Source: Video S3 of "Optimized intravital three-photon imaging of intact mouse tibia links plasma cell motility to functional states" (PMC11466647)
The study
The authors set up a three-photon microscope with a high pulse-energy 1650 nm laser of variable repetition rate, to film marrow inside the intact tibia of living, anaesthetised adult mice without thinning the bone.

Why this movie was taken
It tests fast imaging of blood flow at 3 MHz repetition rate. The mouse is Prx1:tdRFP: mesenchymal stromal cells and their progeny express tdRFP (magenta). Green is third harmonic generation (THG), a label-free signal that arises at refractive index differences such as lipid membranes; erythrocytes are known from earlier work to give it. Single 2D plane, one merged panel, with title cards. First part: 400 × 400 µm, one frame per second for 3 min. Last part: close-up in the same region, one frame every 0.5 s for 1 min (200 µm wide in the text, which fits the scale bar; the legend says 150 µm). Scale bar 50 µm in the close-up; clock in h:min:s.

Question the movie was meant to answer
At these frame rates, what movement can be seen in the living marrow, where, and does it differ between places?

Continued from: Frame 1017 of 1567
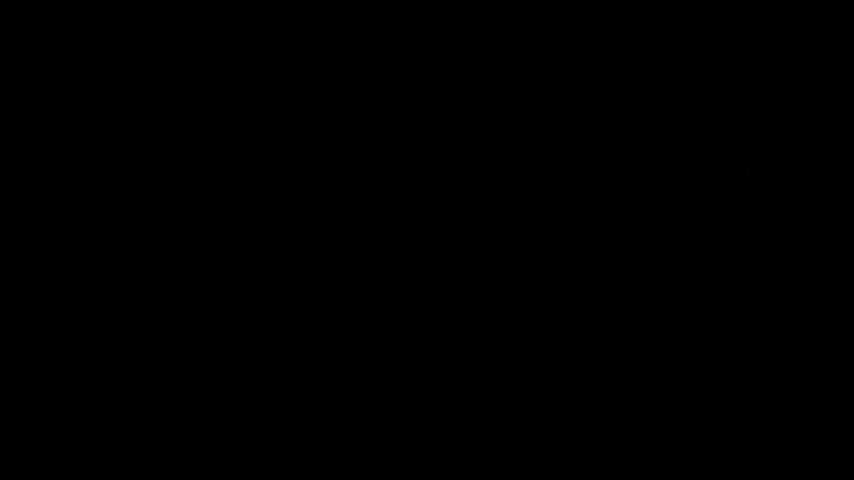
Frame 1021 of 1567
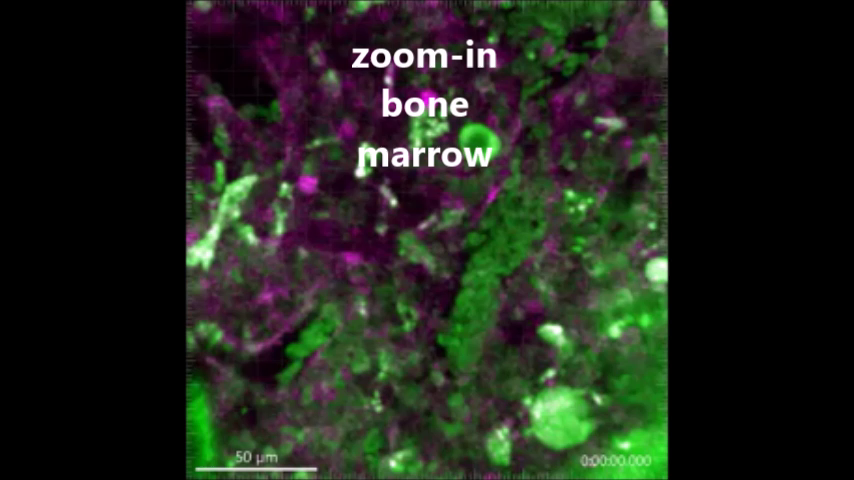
The close-up catches neighbouring marrow vessels holding different amounts of blood, although with the clock at zero this is distribution, not flow. The straight sinusoid, about 20 µm wide, is packed with small, roughly round THG bodies the size of erythrocytes, plus a few tiny dark gaps that are probably plasma. A wider lumen beyond it, probably the wide sinus, carries separate, partly elongated bodies with THG-free spaces among them. A narrow branch has a column of bodies along one part and an empty stretch beside it, and another largely dark space has only a few at its margin.

This uneven filling fits unequal sharing of erythrocytes and plasma at branch points. Thin tdRFP lines border several of these spaces, as expected for perivascular stroma. Resolved cells in the packed sinusoid support my caution that the earlier grain partly reflected dense packing and coarser sampling, rather than speed alone. The ring-shaped body, about 16 µm across, remains a probable adipocyte.

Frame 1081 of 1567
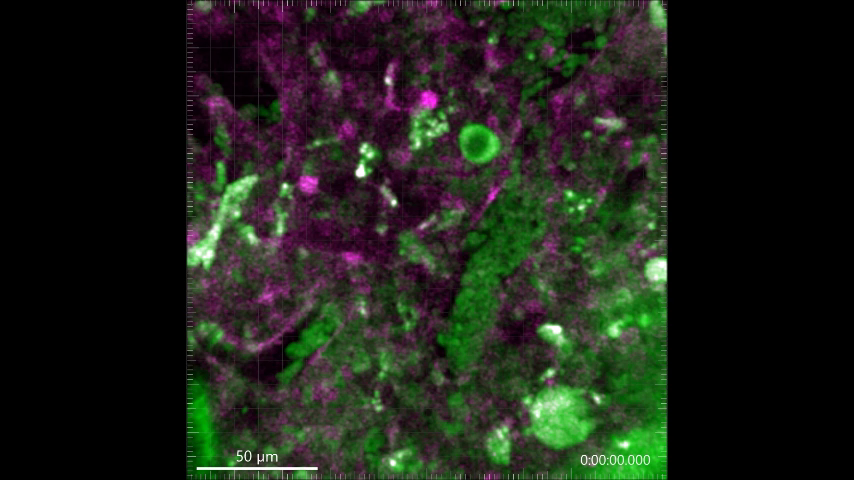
The marrow shows no event here, because this view is the same moment as the last, shown with finer texture: the cells in the packed sinusoid and the narrow branch match one for one, so apparent differences in smoothness or column width carry no biology.

The anatomy is clearer, though. A thin tdRFP process with a brighter thickening follows the straight sinusoid's edge, and similar lines flank the narrow branch, as expected for perivascular stromal cells. Compact tdRFP bodies about 7 µm across are probably stromal cell bodies or processes cut crosswise. One touches a cluster, about 16 µm wide, of THG-bright granules 1 to 2 µm in size. Granules this coarse suggest a mast cell or a macrophage holding lipid or debris; neither is proven.

The ring-shaped body is small for a mature marrow adipocyte, so it may be an immature one or a large one cut near its top.

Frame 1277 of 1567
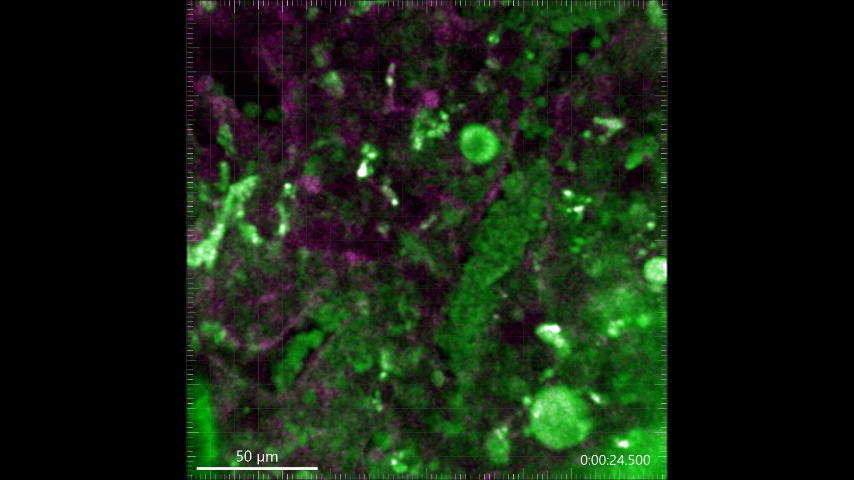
Erythrocytes travel through the narrow branch in trains, and at this rate single cells can be followed: they all move from the end farther from the straight sinusoid to the end nearest it, at about 3 to 4 µm/s. The branch's thinning is a plasma gap passing through. Between about 7 and 9.5 s its far half holds no cells, a lone cell enters at 10 s, a clump follows at 13 s, and after a second gap a beaded row, one or two cells across, fills it by 20 to 24.5 s. The flanking tdRFP lines keep their spacing, so supply changes without collapse. In microfluidic networks erythrocytes divide unevenly at forks and can linger there (PMC6941945, PMC11480766), which could produce such trains.

In the wide sinus most cells change place within a second, but one body of about 6 µm stays beside the wall throughout, and a second is clearly held there from about 21 s as a plasma-like gap opens around them. They may be arrested blood cells or part of the wall.

The straight sinusoid keeps a dense fill whose cells are too tightly packed to match reliably. tdRFP dims steadily, as expected from bleaching.

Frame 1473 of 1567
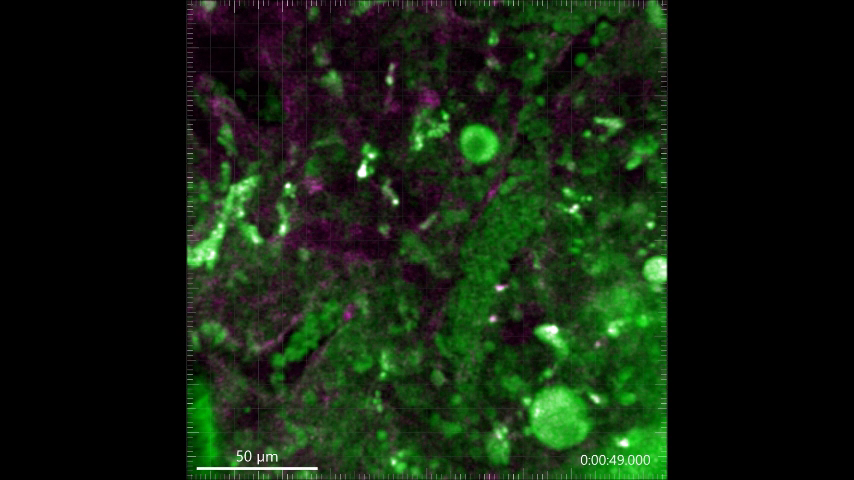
Flow in the narrow branch speeds up while keeping its direction: erythrocytes continue toward the straight sinusoid, at about 2.5 µm/s near 27 s, about 6 to 7 µm/s between 32 and 40 s, and about 4 µm/s again by 45 s. The column turns broad and smooth at 32 to 34 s, when cells are packed and faster; faster cells are also blurred slightly between blended scans. A plasma gap enters at 36 s and crosses about 16 µm in 3 s, moving with the cells around it. By 48 to 49 s the trailing end thins to single file. The vessel's tdRFP borders keep their spacing, so pressure or upstream supply probably changed rather than calibre.

In the wide sinus, two erythrocyte-sized bodies keep their places beside the wall, moving by less than about 2 µm, while cells across the gap change from image to image. Adhesion or very weak flow at the wall could hold them; fixed wall cells are not excluded.

A tdRFP body beside the branch and two small spots beside the straight sinusoid brighten almost in place. They are probably stromal parts entering the plane through slight depth drift, which cannot make a gap travel along a vessel.

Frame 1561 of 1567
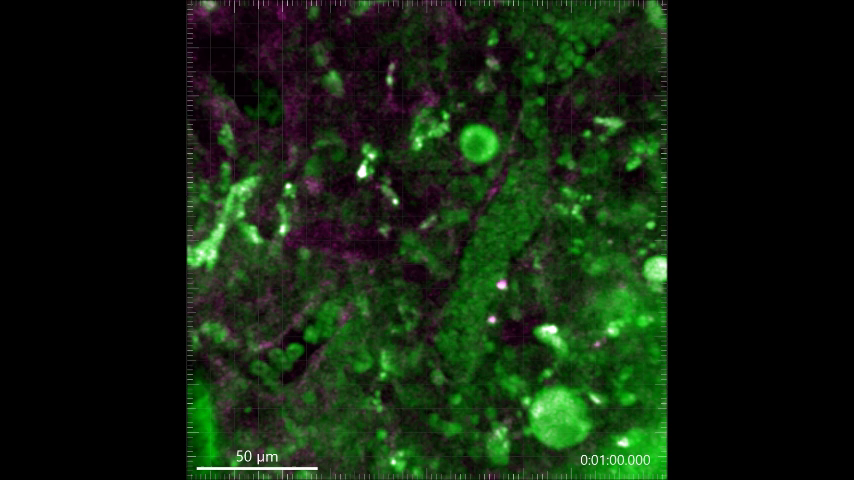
Flow in the narrow branch slows as its supply thins: from 50 s to the end erythrocytes creep toward the straight sinusoid at about 1.6 µm/s, roughly a quarter of their speed ten to fifteen seconds earlier. The column stretches to single file by about 56 s, and by 1:00 a few round cells of about 6 to 7 µm remain in the far half, some with dimmer centres as expected of biconcave discs. The tdRFP borders stay apart, so the branch loses cells without collapsing.

The wide sinus changes the other way. Its gap persists, with the two held bodies still beside the wall, until about 56 s, when a dense cluster of erythrocyte-sized cells fills in around them. In the mostly dark space elsewhere, THG bodies come and go along one margin and form a larger group at 1:00. These opposite changes argue against one marrow-wide drop in flow and favour local sharing of cells between branches, although no shared fork is seen.

The tdRFP body beside the branch now fades, while the spots beside the straight sinusoid do not, so slight depth drift remains likely. Granular clusters and presumed adipocytes stay put.

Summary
Bone marrow sinusoids share blood through interconnected channels, and here erythrocytes moved slowly, at different speeds and densities in neighbouring vessels, while the surrounding tissue held still. Prx1-lineage tdRFP outlined stroma along the vessel walls; THG showed erythrocytes, presumed adipocytes, granular cells and cortex. In the 400 µm recording, blood in the lower straight sinusoid crept toward the wide sinus at about 1 µm/s. Single cells crossed a round lumen near the cortex at about 0.3 to 0.5 µm/s from about 0:50 to 2:06. The wide sinus thinned from about 1:20 and had recovered only partly by the end. In the close-up, every cell followed in a narrow branch moved toward the straight sinusoid, at about 3 µm/s on average: faster (6 to 7 µm/s) at 32 to 40 s, slower (1.6 µm/s) after 50 s. Plasma gaps travelled with the cells, and the tdRFP borders stayed apart. Slight depth drift is likely, but cannot make a gap travel. Shifting pressure and uneven sharing at forks are plausible causes, though neither was measured.

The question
The movie answers largely. The movement seen is mainly of blood cells inside vessels; stroma, presumed adipocytes and granular clusters stay put. At 0.5 s per frame, cells in the narrow branch can be followed, giving direction and speed (frames 1081 to 1561). At 1 s per frame, only the slowest blood can be followed: the lower straight sinusoid (frames 181 to 769) and the round lumen (frames 411 to 685). Movement differs between places. The straight sinusoid stays mostly dense, the wide sinus alternates between separate bodies and dense fill, the narrow branch carries trains, and two bodies beside the wide sinus's wall hardly move for most of a minute. Speed in the wide sinus and upper straight sinusoid remains unmeasured, because cells there are too packed or too fast to match. The speeds followed are far below the 0.75 mm/s given as an example from muscle vessels with THG (PMC4059650); whether anaesthesia, location or normal marrow physiology explains this is open, and the slow vessels are the ones this sampling can follow.

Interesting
1. The narrow branch changes speed about fourfold within 15 s, and empties and refills, without its tdRFP borders closing. I am confident of direction, speed and changing supply, less of the cause. Fluorescent dextran in plasma, fast line scans along both vessels, and heartbeat and breathing records would separate plasma skimming, pressure shifts and pulsation.

2. Some bodies linger at vessel walls. Two of about 6 µm hold their places in the wide sinus during the close-up while other cells pass, and one of 7 to 8 µm stays at the tip of its side pocket from 2:27 to 2:58. A tdRFP body also slides about 10 µm along the same sinus's wall from 2:31 to 2:38. That they hold or slide is fairly secure; adhesion and identity are not. Labelling leukocytes (CD45), erythrocytes (Ter119) and endothelium, and blocking selectins or integrins, would test this.

3. Clusters of coarse, THG-bright granules keep their places, some touching tdRFP bodies. They may be macrophages or mast cells in stromal niches. That they are resident over minutes is fairly secure; their identity is not. F4/80 or CD169 labelling, or avidin for mast cell granules, would identify them.

